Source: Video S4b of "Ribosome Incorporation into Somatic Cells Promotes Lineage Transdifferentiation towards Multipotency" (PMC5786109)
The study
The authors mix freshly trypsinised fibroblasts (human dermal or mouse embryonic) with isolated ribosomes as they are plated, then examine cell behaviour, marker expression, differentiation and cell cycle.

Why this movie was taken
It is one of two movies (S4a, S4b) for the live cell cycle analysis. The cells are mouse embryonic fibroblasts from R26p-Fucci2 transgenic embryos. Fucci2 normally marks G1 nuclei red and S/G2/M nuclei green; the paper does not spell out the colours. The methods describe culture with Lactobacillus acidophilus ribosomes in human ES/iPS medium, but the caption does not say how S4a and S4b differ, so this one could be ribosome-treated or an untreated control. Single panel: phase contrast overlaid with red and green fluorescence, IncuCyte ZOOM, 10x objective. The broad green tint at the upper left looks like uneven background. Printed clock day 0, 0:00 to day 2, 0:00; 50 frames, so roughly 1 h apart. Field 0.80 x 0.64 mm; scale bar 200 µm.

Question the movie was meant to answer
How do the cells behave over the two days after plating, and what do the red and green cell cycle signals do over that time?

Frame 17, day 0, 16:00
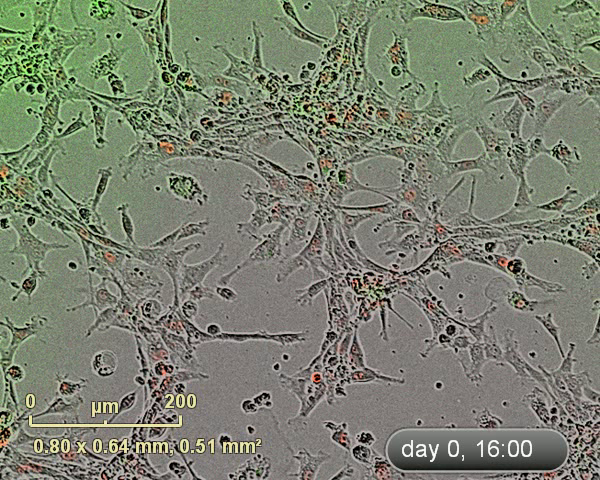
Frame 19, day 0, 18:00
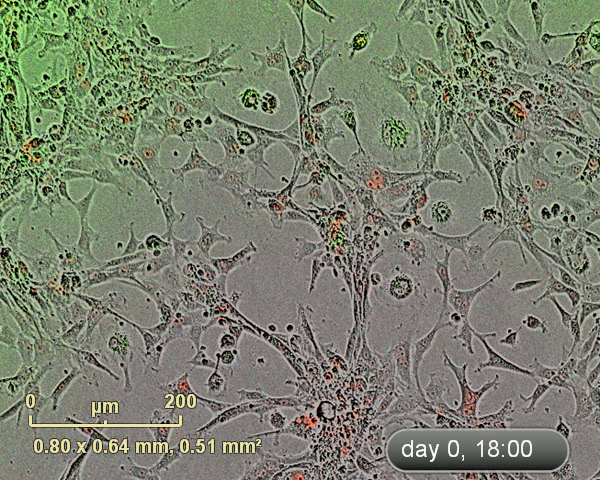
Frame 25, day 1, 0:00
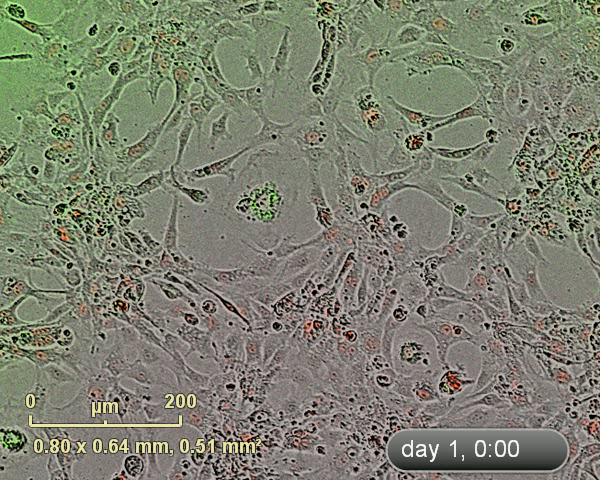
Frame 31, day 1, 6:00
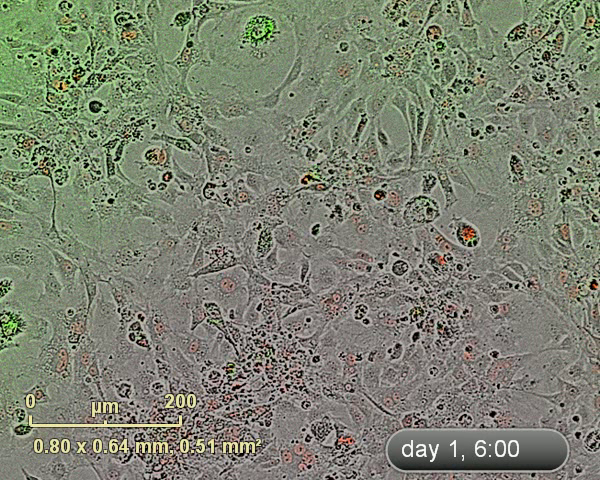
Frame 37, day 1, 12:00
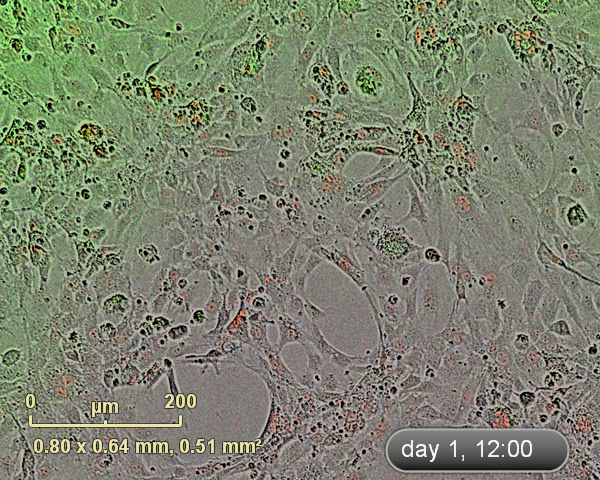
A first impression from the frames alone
Some apparent holes are probably occupied by giant, extremely thin cells. Several smooth, rounded areas 100-190 µm across have a granular cell body at or near the centre, or faint Cdt1-positive nuclei inside. Such areas look like holes by phase contrast but are better read as the lamella of one huge cell. This matters because the bare-surface estimates in my notes would then mix real gaps with thin cells, and because cells this large and thin are typical of senescent or polyploid fibroblasts or of fully spread macrophages.

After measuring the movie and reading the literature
Some smooth patches are cells, others look empty
In what is probably the untreated control movie, a few smooth round patches in the fibroblast sheet are very thin spread cells, at least one of them centred on a green granular body, while the largest late clear patches mostly look empty, though no stain was used to prove it.

Limits first: no membrane, actin, DNA or macrophage stain exists for this movie, so what covers each patch, and what kind of cell it is, cannot be settled here.

By the end of day one the fibroblasts in S4b form a sheet with many smooth rounded patches. The first reader suspected that some are not holes but huge thin cells. For a few this is well supported; for most of the largest late ones it is not.

The best case has a green granular centre and a wide, round, nearly featureless skirt, like a fried egg. Its own outline shows in all eight enlarged frames of this kind, though these are repeat views of perhaps one or two cells. The stage jumps by up to 195 px; after measuring the shifts, one cell can be followed through seven frames from day 1 1:00 to 12:00, with the skirt examined closely in five of them (7 h). Its skirt, like that in frame 25, is about 100-140 um across. The 190 um patch at day 1 0:00 is wider than the cell inside it. Skirts are more textured than clear patches in four of five frames; one patch ties in the fifth, and granule ringing may add to the difference.

At day 2 0:00 the dense body is a bright-rimmed rounded cell lying on the patch; two dim nuclei elsewhere suggest two thin cells or one binucleate cell. Two other patches hold a single nucleus each. Two of four measured patch nuclei are in the top tenth of red areas and two are ordinary, so polyploidy is neither shown nor excluded.

Of 35 large smooth entries from frame 30 on, 12 are rimmed with no nucleus, 4 contain a nucleus, 1 adjoins a granular body and 18 are irregular sheet (one unblinded reader, repeats included). One nucleus-free hole recurs in five frames over 7 h after registration, so it is probably a gap. But texture failed to separate a nucleus-bearing patch from such holes (3.55 against 3.19 and 3.38), so bareness is inferred.

What the granular cells are is untested. Green peaks off-centre in three of six profiles and centrally in three, including both of the tracked cell, so granular autofluorescence is possible, not shown. Macrophages are known in MEF cultures (PMC10721173) and are my first guess, at about one half.

None of three other movies repeats it; S4a has similar cells but no sheet. Fig 5e and the searched text do not mention it. Thin cytoplasm defeating phase contrast is a known problem (PMC4260842). The lesson is modest: register frames first, and treat gap areas as upper limits.

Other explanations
1. All patches are bare and granular cells merely sit in them: about 0.08. For: mean brightness does not differ; part of the f25 patch is clear beyond the cell's outline; the dense body in f49 is just lying there. Against: separate outline inside the f25 gap, skirt travelling with 1 cell, nuclei in 4 entries.
2. All or most smooth patches are giant cells: about 0.12. For: texture cannot exclude an extremely thin lamella. Against: 12 of 35 late entries have rims and no nucleus, some at the lowest texture in the movie.
3. Identity of the nucleus-only patches: senescent or polyploid fibroblasts, about 0.3. For: large flat shape; 2 of 4 measured nuclei (137 px in f49, 119 px in f42) exceed the 90th percentile of red-peak areas in their frames (122 and 118 px). Against: the other 2 (90 and 87 px) equal an ordinary neighbour (89 px), red peaks include debris, and half-maximum areas of dim nuclei are unreliable. DNA content untested.
4. Identity of the granular cells: dying or vacuolated fibroblasts, about 0.3; or large S/G2/M fibroblasts with true nuclear green, about 0.2. For the latter: central green in 3 of 6 profiles.
5. Compression or display filtering as main cause: about 0.05. Chroma blocks are visible, but outlines and nuclei recur between frames.

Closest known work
Nearest: PMC10721173 (opened at passages): macrophages contaminate MEF cultures, around 5% rising to 10-15% over 10 days of reprogramming. Same: a macrophage minority in MEFs, if that is what these cells are. Differs: identified by markers; nothing on patches mistaken for holes.
PMC4260842 (opened at passages): low cytoplasm-background contrast and halos make phase-contrast confluence hard to measure. Same measurement problem; not these cells.
PMC3265176 (opened at passages): phagocytosed material makes green-channel autofluorescent inclusions in macrophages. Differs: retinal material, cell lines.
PMC13736106 (opened at passages): primary MEFs senesce within about five passages; no giant thin cells measured in the passages read.
PMC9035892 (title and opening only): multinucleated giant macrophages.
Left as new: only the particular instance, thin cells looking like gaps in this movie.

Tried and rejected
Full-resolution frame-to-frame correlation: about 0.02, no tracking possible; coarse texture maps with free shift worked and show stage jumps of about 60-195 px, near-identical in S4a and S4b (26-27: 108 and 105 px). Unregistered hole comparisons are therefore unsafe. A clean three-frame interleave of fields: not supported. Mean brightness of skirt vs gap: no difference. Texture as a sole test of occupancy: fails for the f49 (380,75) patch. ROIs hole31, hole31b, hole32R and lam24 in a check were misplaced or crossed edges and are not used; hole31 (7.64) exceeded its skirt (6.00), so f31 gives no usable pair. An earlier version of this report said the patch nuclei are not unusually large; 2 of 4 are in the top tenth, so that is withdrawn. A check returned nothing and was rerun as a check.

